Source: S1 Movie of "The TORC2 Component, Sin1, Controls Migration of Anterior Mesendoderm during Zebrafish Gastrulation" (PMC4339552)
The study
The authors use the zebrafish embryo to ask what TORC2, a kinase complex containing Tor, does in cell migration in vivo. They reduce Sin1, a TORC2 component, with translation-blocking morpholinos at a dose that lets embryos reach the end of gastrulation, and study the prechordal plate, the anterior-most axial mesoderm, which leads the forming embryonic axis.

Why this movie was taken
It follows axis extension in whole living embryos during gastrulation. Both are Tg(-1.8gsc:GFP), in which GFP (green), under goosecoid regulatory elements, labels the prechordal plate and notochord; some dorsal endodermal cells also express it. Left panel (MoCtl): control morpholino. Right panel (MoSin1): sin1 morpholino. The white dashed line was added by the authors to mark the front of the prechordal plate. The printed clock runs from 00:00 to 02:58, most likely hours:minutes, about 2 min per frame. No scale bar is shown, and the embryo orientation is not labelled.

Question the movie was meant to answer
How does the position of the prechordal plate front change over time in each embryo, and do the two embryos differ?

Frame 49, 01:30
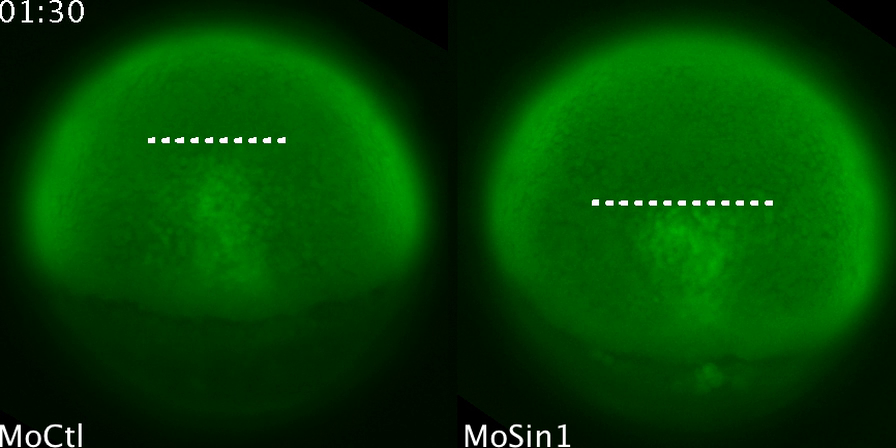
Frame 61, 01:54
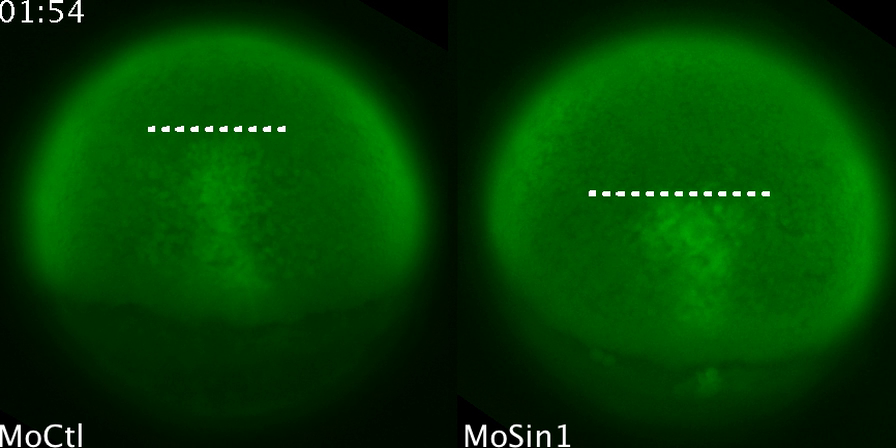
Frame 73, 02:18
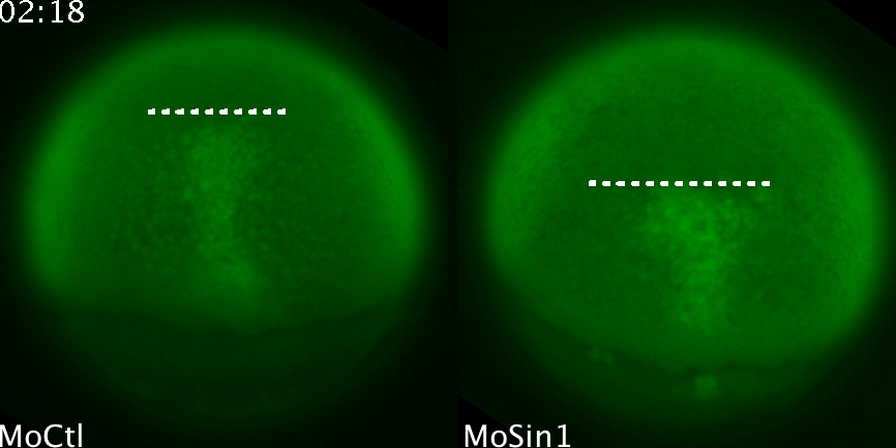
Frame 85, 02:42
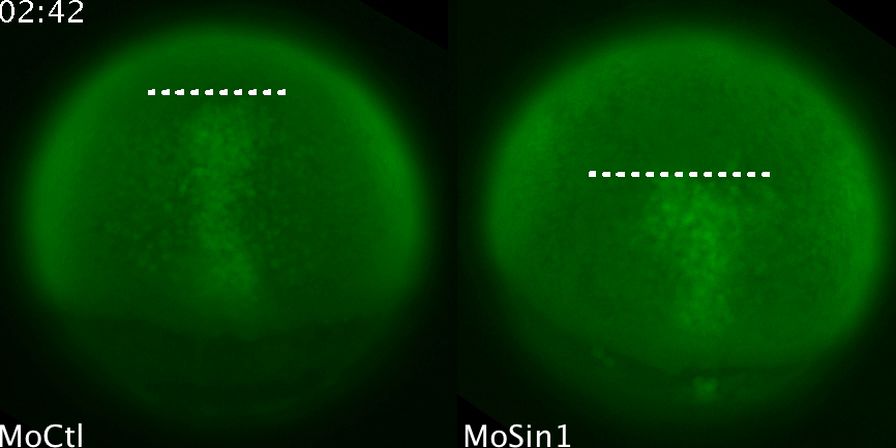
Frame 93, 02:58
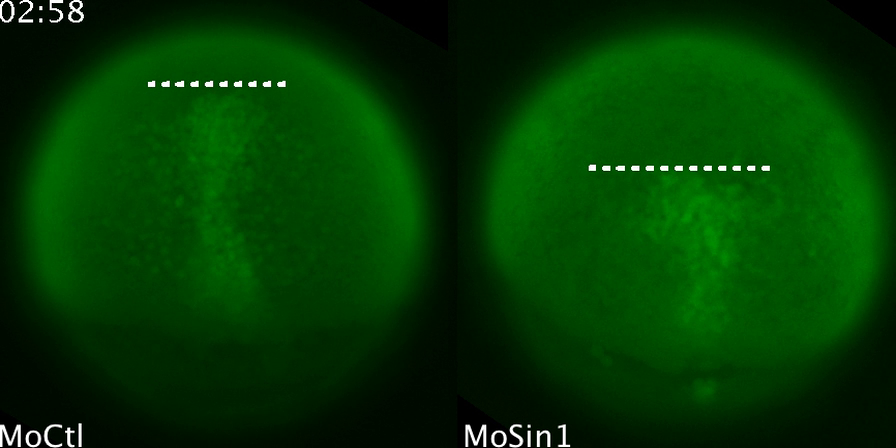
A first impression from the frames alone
The morphant plate broadens and frays while the control plate stays compact and its axis narrows. From about 01:30 the morphant's labelled front widens into a funnel or T shape with ragged lateral wings above a narrow stalk, and by 02:58 some labelled cells are strung out to one side. The control's anterior tissue keeps or reduces its width. Opposite width trends are not just slow motion of the same shape. Cells may be pushed outward when following axial tissue extends into a slow plate, or poorly oriented cells may spill sideways. The compression idea is a guess; the stalk lengthens in the movie, but force is not visible.

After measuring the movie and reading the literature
Sin1-deficient plate stays wide while control narrows
In the one treated fish embryo filmed here, the tissue leading the body axis stayed wide and became ragged on a narrower stalk, while the control's narrowed early; the reported widening after 90 minutes is not seen in this movie, although another treated embryo widened slightly.

The prechordal plate leads the zebrafish axis toward the animal pole while the notochord behind it narrows and lengthens. The first reader saw the sin1 morphant's plate widen into a ragged T from 01:30 while the control stayed compact, and guessed that following tissue squeezes it outward. No severing or force test exists in these movies, so that cause is untested.

The late widening fails in the one morphant filmed here (0 of 1). From frame 49 its head goes from 90 to 81 px, and from 78 to 76 px when measured against its own brightness. The control is also flat then and itself ends as an hourglass.

The shape is real. The morphant has a wide, uneven head on a narrower stalk. Wide heads appear in 2 of 2 whole-embryo morphant recordings, counting S4. Within the S1 pair it is not just a slower control: at 120 px of labelled axis the control is 65 px at the head and 98 px further back, the morphant 90 and 68 px. The control does its narrowing early, from 99 to 60 px by frame 49; the morphant head does not narrow.

Some results cut the other way. The S4 morphant head widens by about 10 px and its control by 2 to 4, though a whole-axis 35% threshold shows neither widening. In S1 the morphant may widen before frame 43, 76 to 91 px on one measure, nearly flat on others; Fig 2A, apparently the same pair, also looks wider at 60 min. Whether the morphant stalk narrows depends on the measure. Modest sideways spreading is therefore possible.

Squeezing has little support. Flow shows stretch along the morphant head for most of the movie; only the last three intervals hint at shortening, and neighbouring tissue spreads too.

My best account, at about even odds, is that the plate fails to narrow and advance while the axis behind it lengthens. The paper's slow, poorly directed cells with few, randomly pointing protrusions could be the reason, but that link is inference. One pair with different starting outlines leaves ordinary variation a serious rival.

The source reports axial widening and raises notochord pushing, but plots front speed and cell tracks, not plate width. A laterally expanded gsc:GFP domain is known in pcdh18a morphants, while slow fz7 mutants have an elongated plate. What remains is a small instance of a known kind.

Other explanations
1. Following tissue squeezes a slow plate sideways (first reader). The severing test cannot be run. For: in frames 81-92 head lateral strain is highest (0.0125) with along-axis strain -0.0026 [-0.0043 to 0.0009]; S4 morphant head widens. Against: along-axis strain is positive in frames 25-47 (0.0144) and 49-92 (0.0047), i.e. stretch; stalk (0.0113) and tissue ahead (0.0083) spread too; S1 head outline does not widen late. About 0.08.
2. Poorly oriented cells keep spilling sideways. For: randomised directions in the paper, ragged edge, S4 morphant widening +10 px, possible early widening in S1. Against: no late outline widening in S1; flat nuclear spread in S3 (field-limited). About 0.15.
3. Embryo variation, delayed epiboly, initial shield shape or view angle. For: n=1 pair, paper states epiboly delay, outlines differ at the start (86 versus 99 px). Against: differs at matched length; wide head in S4. About 0.2.
4. Imaging effect (fading haze, blur, endodermal GFP, threshold). Likely contributes to the late fraying; does not remove the width difference at three thresholds and baselines. About 0.07 for the shape.

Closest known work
Nearest: PMC7609436 (opened by passages): pcdh18a morphants, in the same Tg(gsc:GFP) readout, have a laterally expanded gsc domain and wider notochord; transverse broadening rate measured; laser ablation at the plate-notochord border done. Same: wide gsc:GFP domain with impaired plate. Differs: gene and E-cadherin recycling mechanism; mutants showed no significant notochord widening. LEFT AS NEW: only that a sin1 morphant plate head fails to narrow, giving a head-heavy profile at matched axis length, in one pair.
PMC4339552 (source, opened): wide ta/tbx6 axis, slow disoriented plate cells.
PMC6365057 (opened by passages): MZfz7a/b plate stops early but is elongated; slow migration alone need not give a wide plate.
PMC2565064 (opened by passages): zdia2 morphants, fewer plate protrusions, wide notochord; plate width not found.
PMC6023614 (opened by passages): MZpitx2c, wider notochord, less persistent mesendoderm. PMC3798184 (opened by passages): ethanol; no plate widening found.
A follower-guidance polster paper recalled from memory was not found.

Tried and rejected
Row-by-row half-maximum widths: noisy and bounded by the window. Optic flow: valid on a synthetic stretch but equal ahead of the plate, so not used as evidence for plate spreading. Nuclear dots in S2/S3: field-limited, absolute widths not compared. Dashed-line length: an annotation, not a width. My first claims that the morphant stalk clearly narrows and that both S4 heads behave alike were withdrawn after the head-local test.

